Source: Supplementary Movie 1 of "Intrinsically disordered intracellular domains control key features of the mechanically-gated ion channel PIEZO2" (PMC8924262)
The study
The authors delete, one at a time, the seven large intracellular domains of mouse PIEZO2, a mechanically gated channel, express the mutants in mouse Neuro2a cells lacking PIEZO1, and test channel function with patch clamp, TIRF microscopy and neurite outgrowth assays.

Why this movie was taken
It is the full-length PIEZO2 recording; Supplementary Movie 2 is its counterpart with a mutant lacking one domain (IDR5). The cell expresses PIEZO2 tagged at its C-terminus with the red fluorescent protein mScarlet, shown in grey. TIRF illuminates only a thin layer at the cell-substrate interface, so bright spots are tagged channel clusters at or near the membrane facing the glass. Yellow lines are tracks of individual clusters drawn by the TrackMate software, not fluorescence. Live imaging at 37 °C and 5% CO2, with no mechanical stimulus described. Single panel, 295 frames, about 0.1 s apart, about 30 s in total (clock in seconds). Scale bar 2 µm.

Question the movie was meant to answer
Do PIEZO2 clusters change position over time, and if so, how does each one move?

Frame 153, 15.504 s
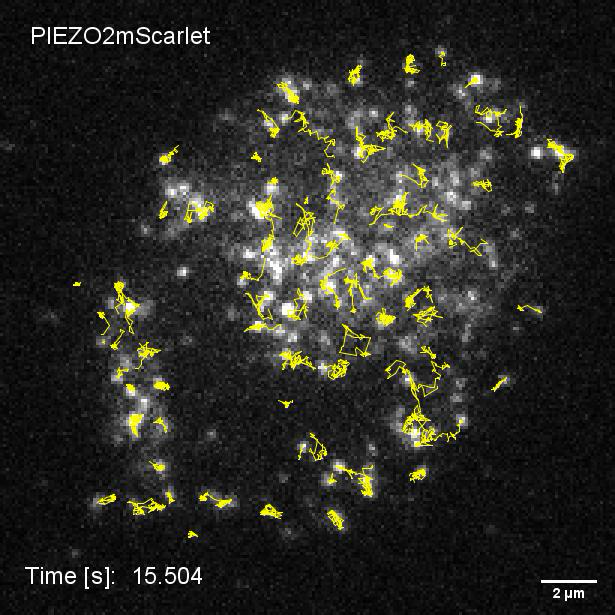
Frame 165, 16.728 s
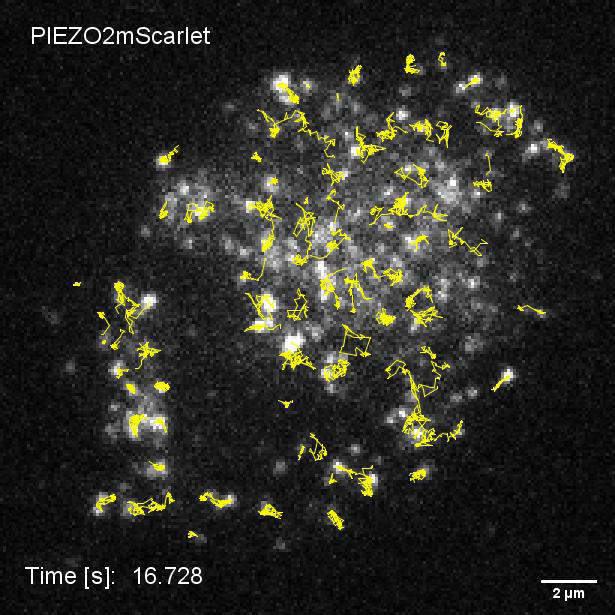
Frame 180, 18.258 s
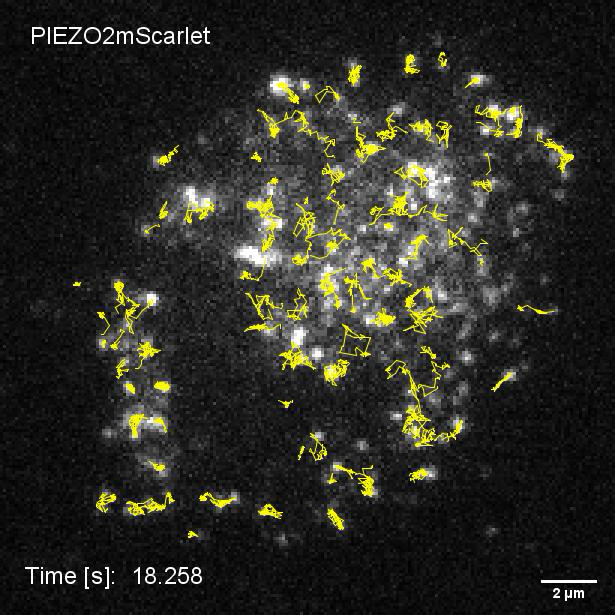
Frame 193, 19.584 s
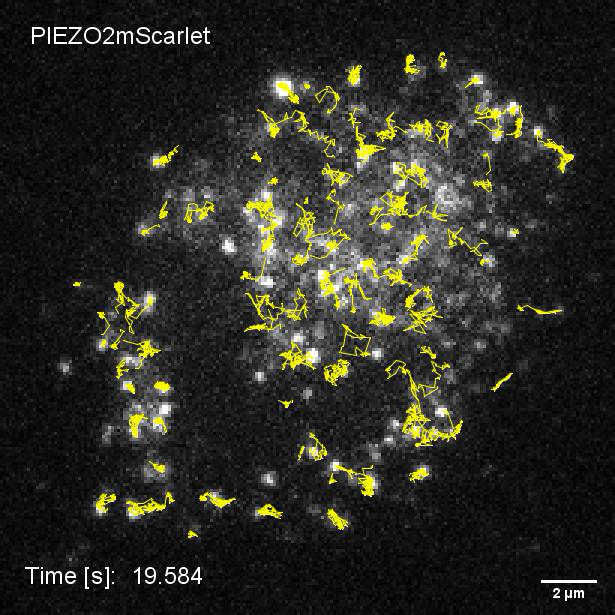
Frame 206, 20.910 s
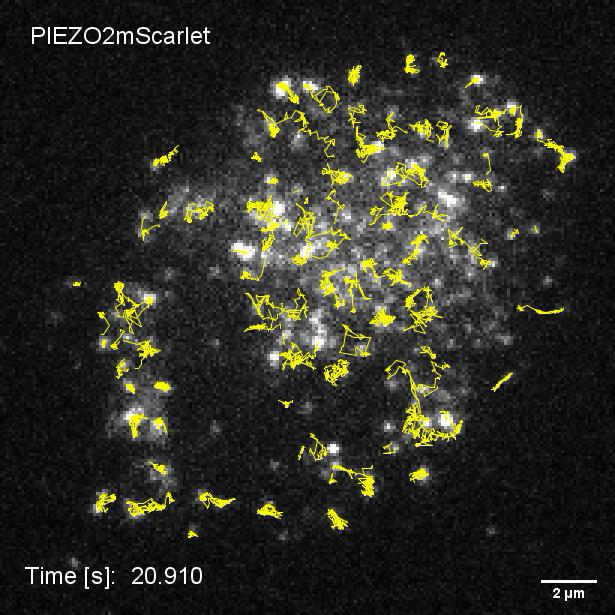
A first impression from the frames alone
One PIEZO2 cluster goes out about 2 µm in steps along a nearly straight line and retraces it faster. Frames: a dim, isolated cluster advances in stops and starts from about 14.2 s, reaches its farthest point near 24.0-24.4 s, then turns and is near its starting place by 27.0 s. The path is almost straight, and few neighbours are available for a tracking switch. Knowledge: free two-dimensional diffusion rarely retraces a line, and the related channel PIEZO1 is reported to be depleted from filopodia (PMC9719557), so a PIEZO2 cluster riding a thin protrusion would be unexpected. Inference: a slow outward and quick inward phase could be a fine protrusion extending and retracting, a carrier changing motors, or a cluster coupled to a filament and pulled back. It is one event, so chance and re-identification after dim moments remain possible.

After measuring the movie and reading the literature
One PIEZO2 spot creeps out, runs straight back
In one cell, one faint spot of the touch channel PIEZO2 moved about 1.7-2 µm out along a nearly straight line in bursts and pauses over about 10 s, then ran back over the same line about seven times faster; the cause was not tested.

What cannot be decided comes first. With no label for membrane, actin or microtubules, no surface-only label and no drug, the cause of this motion is untested, and it is one event in one cell (0 of 1 other movies has a securely linked repeat).

What is seen is solid. One dim spot on the sparse right flank leaves the crowded patch at about 14.5 s, pauses, moves out again, turns at about 24.4 s and is near its start by 27 s. With the yellow overlay masked, the kymograph shows one continuous trace. The outward leg averages 0.16 µm/s, with two bursts at 0.65-0.8 µm/s. The inward leg covers 1.18 µm at 1.03 µm/s, with squared displacement growing as time squared. Sideways spread is about a tenth of the axial spread.

Several measurements weaken an active reading. The outward leg alone has near-linear squared displacement at longer lags. The path was picked as the most striking of about 158 tracks per cell, so at D = 0.03 µm2/s roughly 0.3 equally fast moves per cell would be expected; at D = 0.1 they would be common. Straightness is harder to get in two dimensions (1 of 15,000 walks), but motion confined to a line would supply it. The drawn track is at least two pieces, bridged by my detections.

I favour a carrier on a cytoskeletal track (about 48%). The inward speed far exceeds actin flow on protrusions, 1-5 µm/min, and is near, though below, that of Rab6 vesicles under TIRF, 1.2-1.7 µm/s. Two tracks in the IDR5-deleted movie also show straight runs at 0.6-0.75 µm/s. The main rival (about 30%) is a cluster on a thin standing protrusion: a faint signal lies on the path beforehand and ahead of the spot, but control rows reach the same level, while a neighbouring line carries back-and-forth signal. PIEZO1 depletion from filopodia is not challenged, since no filopodium is shown.

The source paper plots this very path at the right edge of Fig. 4d, as directed at both ends and normal diffusion between, and reports directed motion as a small class, 117 of 2057 tracks. I found no discussion of the reversal, speed or cause, and Supplementary Fig. 6k adds only coefficients. What remains new is small: the pieces form one retraced line with a fast, ballistic return. It is a caution that a TIRF spot described as laterally diffusing may not be doing so. A surface-only label with nocodazole, and a membrane dye, would decide.

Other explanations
1. Cluster moving along a pre-existing thin protrusion or retraction fibre (about 0.3). For: faint ridge on the line before the event (1.5±0.23 and 1.9±0.24 grey levels), ahead of the spot (1.6±0.3), not beyond the turning point (0.33±0.32); the neighbouring streak is stable. Against: control rows reach 1.5-1.9 where other spots lie, and the map shows a faint spot at (567,308) rather than a clean ridge; 1 µm/s is too fast for actin flow. One-dimensional diffusion would explain the straightness, and explains the inward speed only if D is near 0.1, against about 0.02 measured from the outward leg.
2. Protrusion extending and retracting with the cluster at its tip (about 0.09). For: slow out, quick in; slightly more signal behind the spot (3.9±0.7), though afterwards it is also 3.7±0.7, both possibly contaminated by overlay. Against: signal ahead of the spot beforehand; return pause at the outward pause site.
3. Directed motion within the membrane, as shown for EphB2 (about 0.04): there about 0.1 s at about 2.5 µm/s, far shorter.
4. Chance diffusion or spot switching (about 0.09). For: chosen post hoc, dim moments, split track. Against: continuous kymograph, straightness, ballistic MSD.

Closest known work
Nearest: PMC8924262 (source; passages and figures opened): same path plotted, partly as directed; left over are the reversal along one line, the speeds and the ballistic inward run.
PMC7710357 (passages opened): secretory vesicle runs under TIRF at similar, somewhat higher speed; other cargo, with markers.
PMC10662051 (not opened, abstract only): runs, pauses and reversals with opposing motors, reconstituted.
PMC2518865 (passages opened): directed motion along filopodia and retraction fibres at about 2 µm/min, about 25-30 times slower.
PMC6297241 (passages opened): directed receptor motion in the membrane, very brief bursts.
PMC9719557 (passages opened): PIEZO1 depleted from filopodia; a different channel, and no filopodium is shown here.
PMC12820997 (passages opened): mobile and immobile PIEZO1 classes; cites directed MEC-2 puncta.
PMC8577841 (passages opened): PIEZO1 puncta and edge retraction over hours.

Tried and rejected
First automated path jumped to an overlay residue at the left edge after f219; discarded and redone in a bounded region. Ridge test for a pre-existing protrusion: inconclusive, since control rows with static spots give similar values. Counting elongated yellow components: merged tracks make it unreliable, and the mutant movie also has long, thin components (ratios 15-31), so no rate is claimed. Search for a full retrace in the mutant movie: outward and inward runs lie on one axis but could not be joined into one spot. Linking the second line in Movie 1: the brightest position jumps between spots, so no single track.

